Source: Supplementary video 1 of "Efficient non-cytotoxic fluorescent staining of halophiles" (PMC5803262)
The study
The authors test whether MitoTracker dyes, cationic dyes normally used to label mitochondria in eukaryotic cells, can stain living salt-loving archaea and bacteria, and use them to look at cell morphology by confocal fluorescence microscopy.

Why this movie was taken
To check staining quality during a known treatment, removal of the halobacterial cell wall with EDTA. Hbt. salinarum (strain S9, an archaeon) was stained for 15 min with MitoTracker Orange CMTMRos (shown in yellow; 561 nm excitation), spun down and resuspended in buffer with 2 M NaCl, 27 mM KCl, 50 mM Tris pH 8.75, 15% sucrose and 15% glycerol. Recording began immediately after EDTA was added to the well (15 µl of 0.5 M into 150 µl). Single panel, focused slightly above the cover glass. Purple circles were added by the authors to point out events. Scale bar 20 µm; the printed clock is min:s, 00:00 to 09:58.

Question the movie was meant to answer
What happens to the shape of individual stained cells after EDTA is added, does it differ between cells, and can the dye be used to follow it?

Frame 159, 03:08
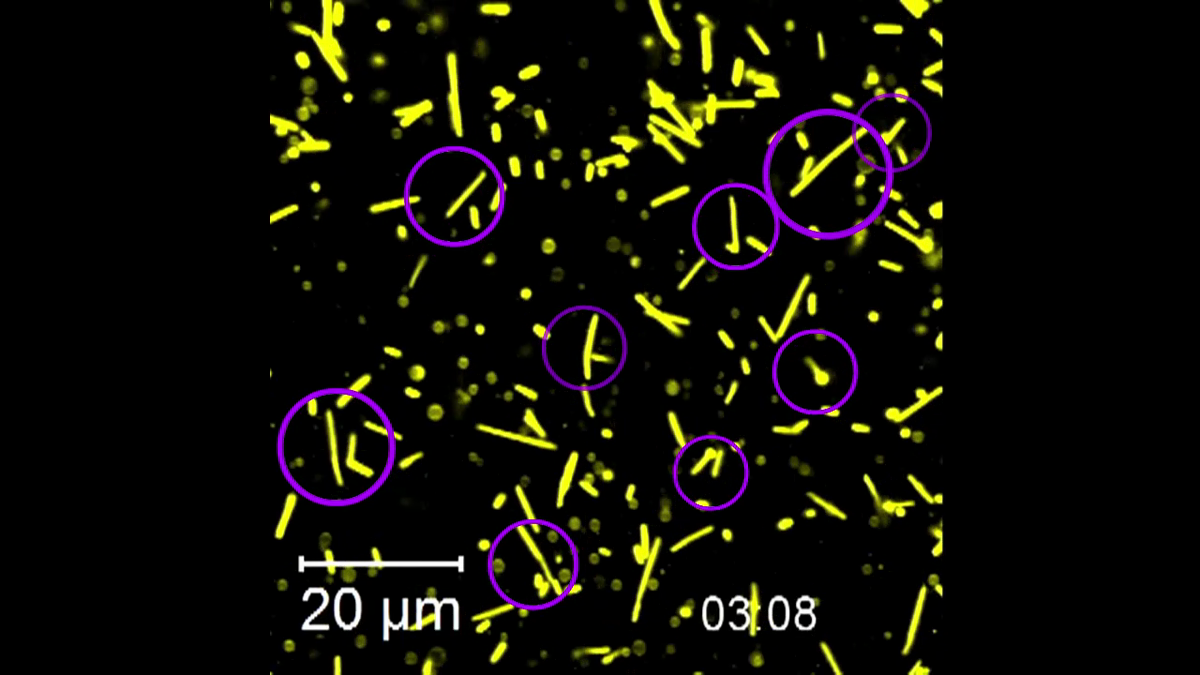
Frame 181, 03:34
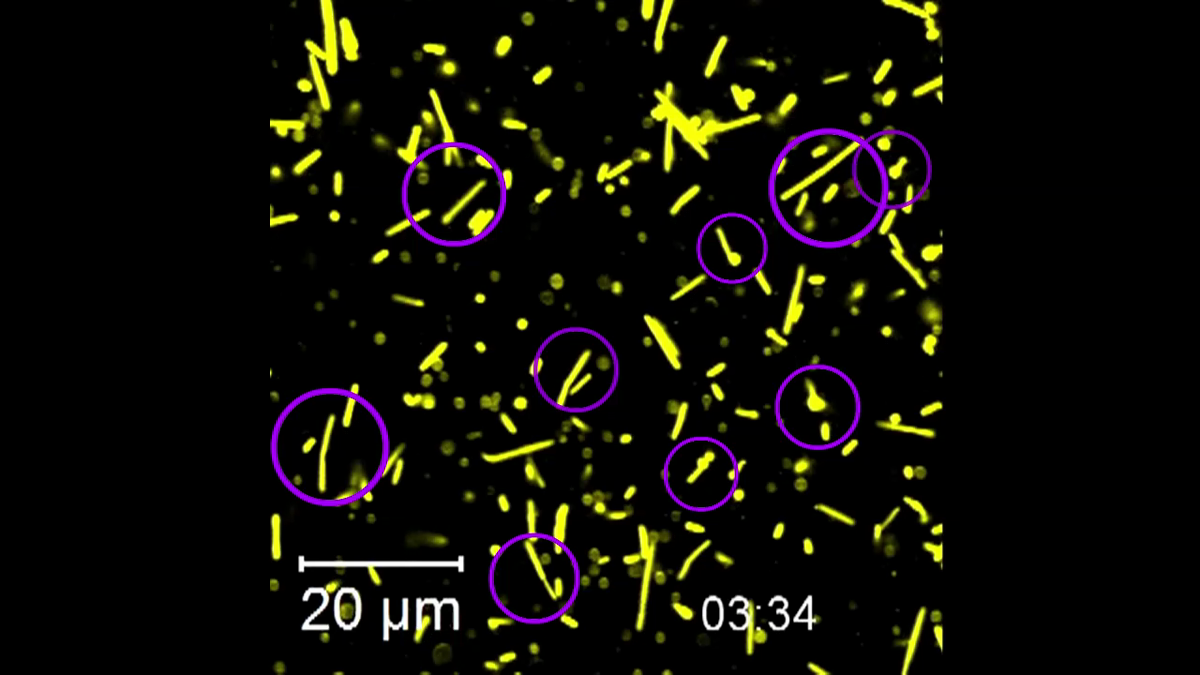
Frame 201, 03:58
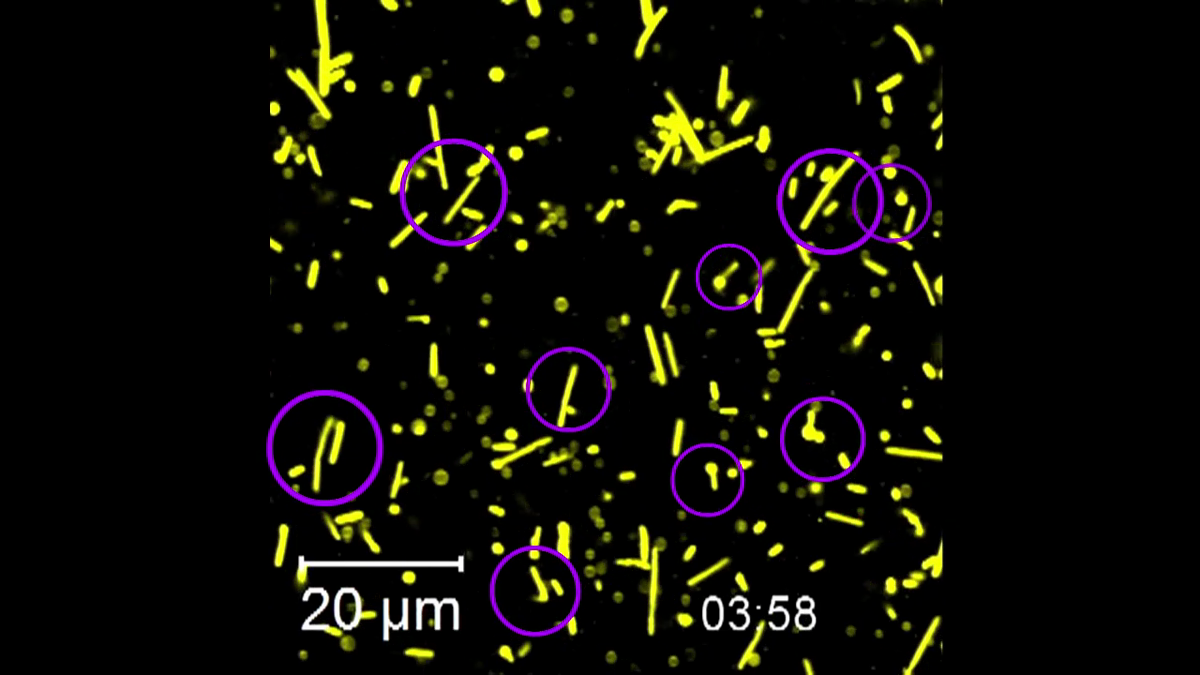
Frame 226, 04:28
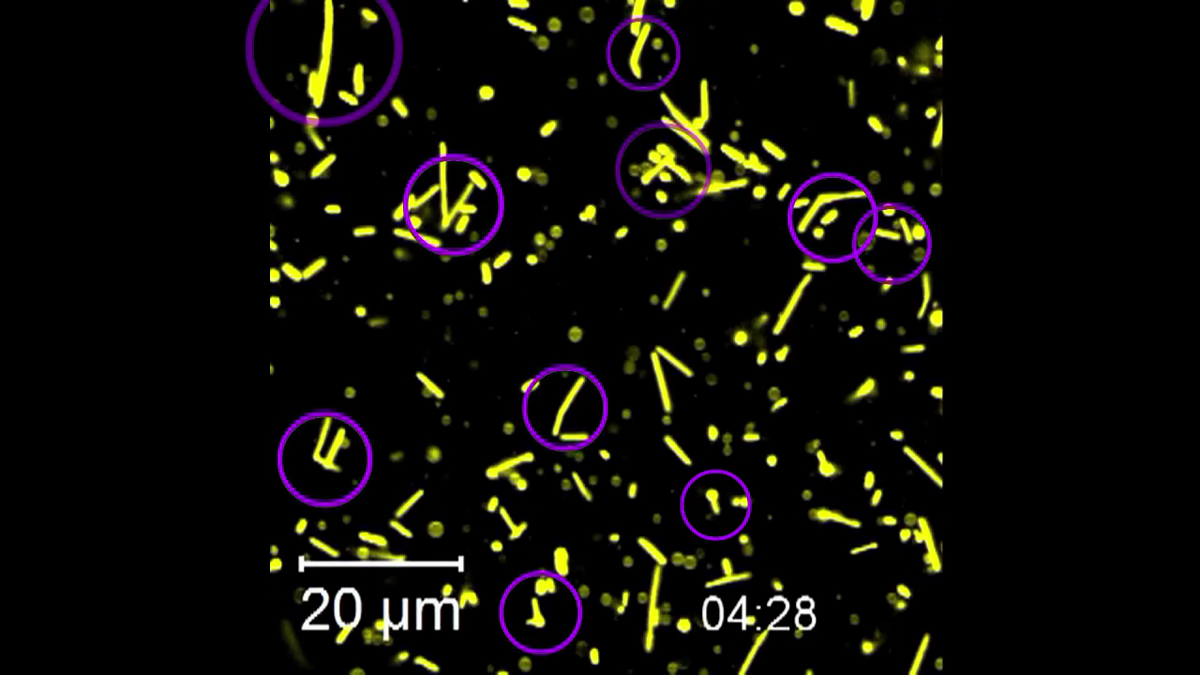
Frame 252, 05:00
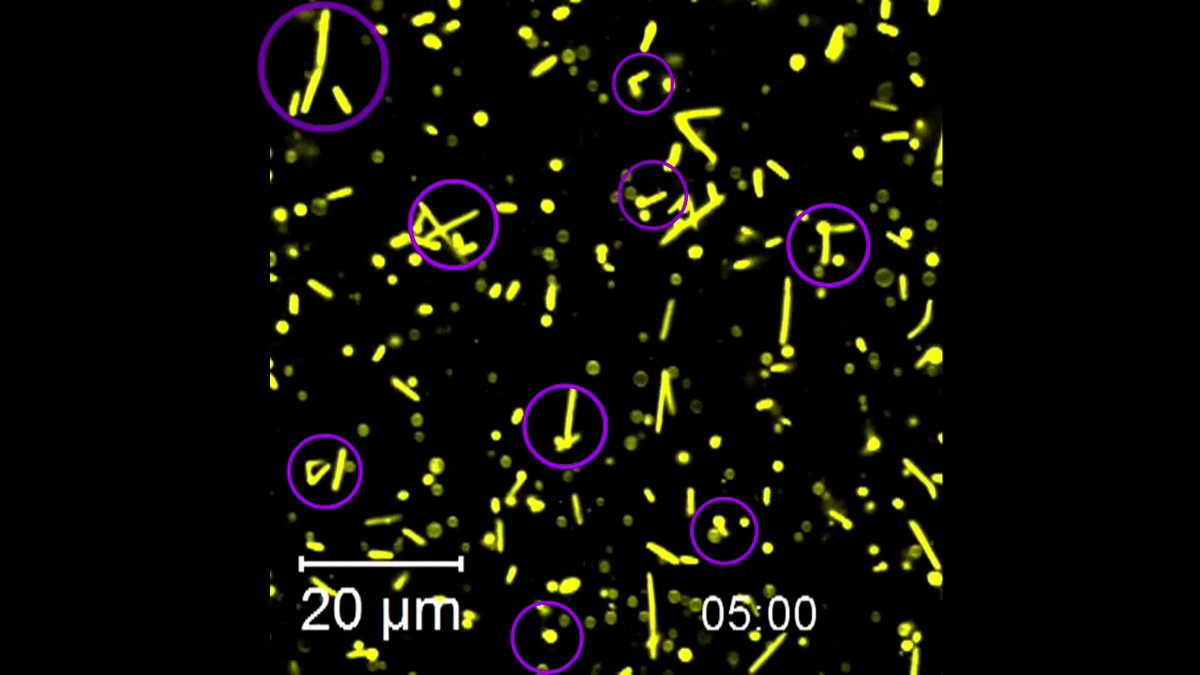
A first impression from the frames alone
A narrow waist visible in a still-straight rod marks where it later hinges. Seen: the straight rod shows a narrow waist from about 03:24, bends at that waist by 03:42, forms a V, and the vertex swells by about 04:22-04:25. The weak site was therefore visible before mechanical failure. Inference: it may be a division site, new wall or a lattice defect. In Haloferax, S-layer insertion at mid-cell is reported (PMC7157517). This is one cell, so the link is only suggestive.

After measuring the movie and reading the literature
Some rods fold at an earlier narrow spot
In 4 of 8 folding archaeal rods examined (two clear cases, two weaker), EDTA makes the cell fold at a narrow spot or change of width that was already there, but one rod folded away from its mark, two had none, and such width changes are common in rods generally.

When EDTA removes the protein wall of Halobacterium, long rods fold into a V before rounding up. The first reader saw one rod narrow at the place where it later folded.

First, what is missing. No division marker, wall stain or untreated series exists here, and I did not follow every marked rod to its fate. The cause of the mark, and how well it predicts folding, are therefore untested.

The mark is real. In the target rod a thick arm meets a thinner arm at about 0.6 of the length, with a small neck in some frames. It is visible from frames 83-96, about two minutes before the fold, which opens at frames 186-191 with its vertex at 0.64. One bulb takes up both arms, so this was not simply two cells in passing contact. Averaging keeps the step (33 % at 0.59) but not a robust neck.

Of eight folding rods scored, four fold at an earlier mark. Two are clear: the target, and an uncircled rod with a neck at 0.56 from the start of recording that folds at 0.53-0.56. Two are weaker: a thick, cluttered rod whose neck deepens and then folds, and a rod with a thin end piece bounded at 0.23 that folds at 0.15-0.23. One goes against: its dip is at 0.62 but it folds at about 0.4-0.5. Two have no significant dip and fold near the middle, and one could not be scored. My earlier single-frame profiles had missed two of these marks.

A further caution is specificity. Among 42 averaged tracks of straight rods, 14 have a width step of at least 12 %, while only 3 have a clear notch, two being the same cell. A step is thus weak evidence; a clear mid-rod neck is rarer, and the one isolated rod shown to have it did fold there.

The likeliest reading is that some rods carry a weak junction which EDTA reveals. A division site is plausible, since this species places its division site variably around midcell and a relative inserts wall protein there, but it is inference and does not suit the mark at 0.23. Saturated display means that thinner may partly be dimmer.

The paper reports midpoint bending in its text, Fig. 4 and video caption; Fig. 5 shows the treatment in agar. None mentions a precursor. The other EDTA movie is too coarse to test it. Suggestive, not established.

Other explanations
1. Rods fold near the middle and the marks coincide by chance or are common: fits A, E, J, K, F and the paper's wording; does not fit B (fold 0.64) or M (0.15-0.23). Strengthened by 14 of 42 tracks having steps. About 30 %.
2. Two cells joined end to end: touching pairs that mimic a hinge exist (x 617, y 277, apart at f21-23). Against for B: collinear for about 2 min while rotating, then one bulb. About 10 % for chance contact; an unseparated daughter pair is a form of the best explanation.
3. Tilt or defocus of one arm: against, sharp fixed boundary over about 100 frames of rotation in B; possible for M, a tapered end. Upper arm is display-saturated, so thinner may partly mean dimmer. About 5 % for B.
4. Neighbour overlap or drawn circle: true in some frames of B, F, H and J, not in the clean frames of B and K.
5. EDTA makes the neck as first stage of failure: possible for F (deepens during treatment), not for K.

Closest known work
Nearest opened: PMC5803262 (source), midpoint bend then rounding. New here: marks visible beforehand in some rods and off-centre folds in B and M.
PMC7157517 (opened, passages): Hfx. volcanii S-layer glycoprotein at midcell, reshaping from midcell during protoplast recovery; other species, recovery not failure.
PMC7439475 (opened, passages): Hbt. salinarum FtsZ1 rings, cytokinesis, variable division placement; no EDTA or bending.
PMC10202317 (opened): review, nothing on EDTA conversion found.
PMC8187382 and PMC10127604 (not opened, abstracts only): midcell divisome in Hfx. volcanii; septum and prey shape in Bdellovibrio.
The source's reference 62 (older phase-contrast study of the conversion) was not available and may already describe this.

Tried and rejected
My own first conclusion, that A, E, J, M and H fold without any precursor (single-frame profiles), did not survive frame averaging: J and M carry marks, one against and one for the reading. First width scan kept one rod because of a strict colour filter, redone. Automatic hinge finder mostly caught touching cells, so no general hinge distribution is claimed. Short rod R: weak dip about 0.3, bends at 0.33-0.41 while swelling, ambiguous and not counted. Circled D not counted because crossing cells hide its fold. Rod A also lies near the scale bar but does not match the described times. About half the frames around the event are near-duplicates and were dropped from the scans and averages. Not run: following every marked rod to its fate, needed for a true predictive value.

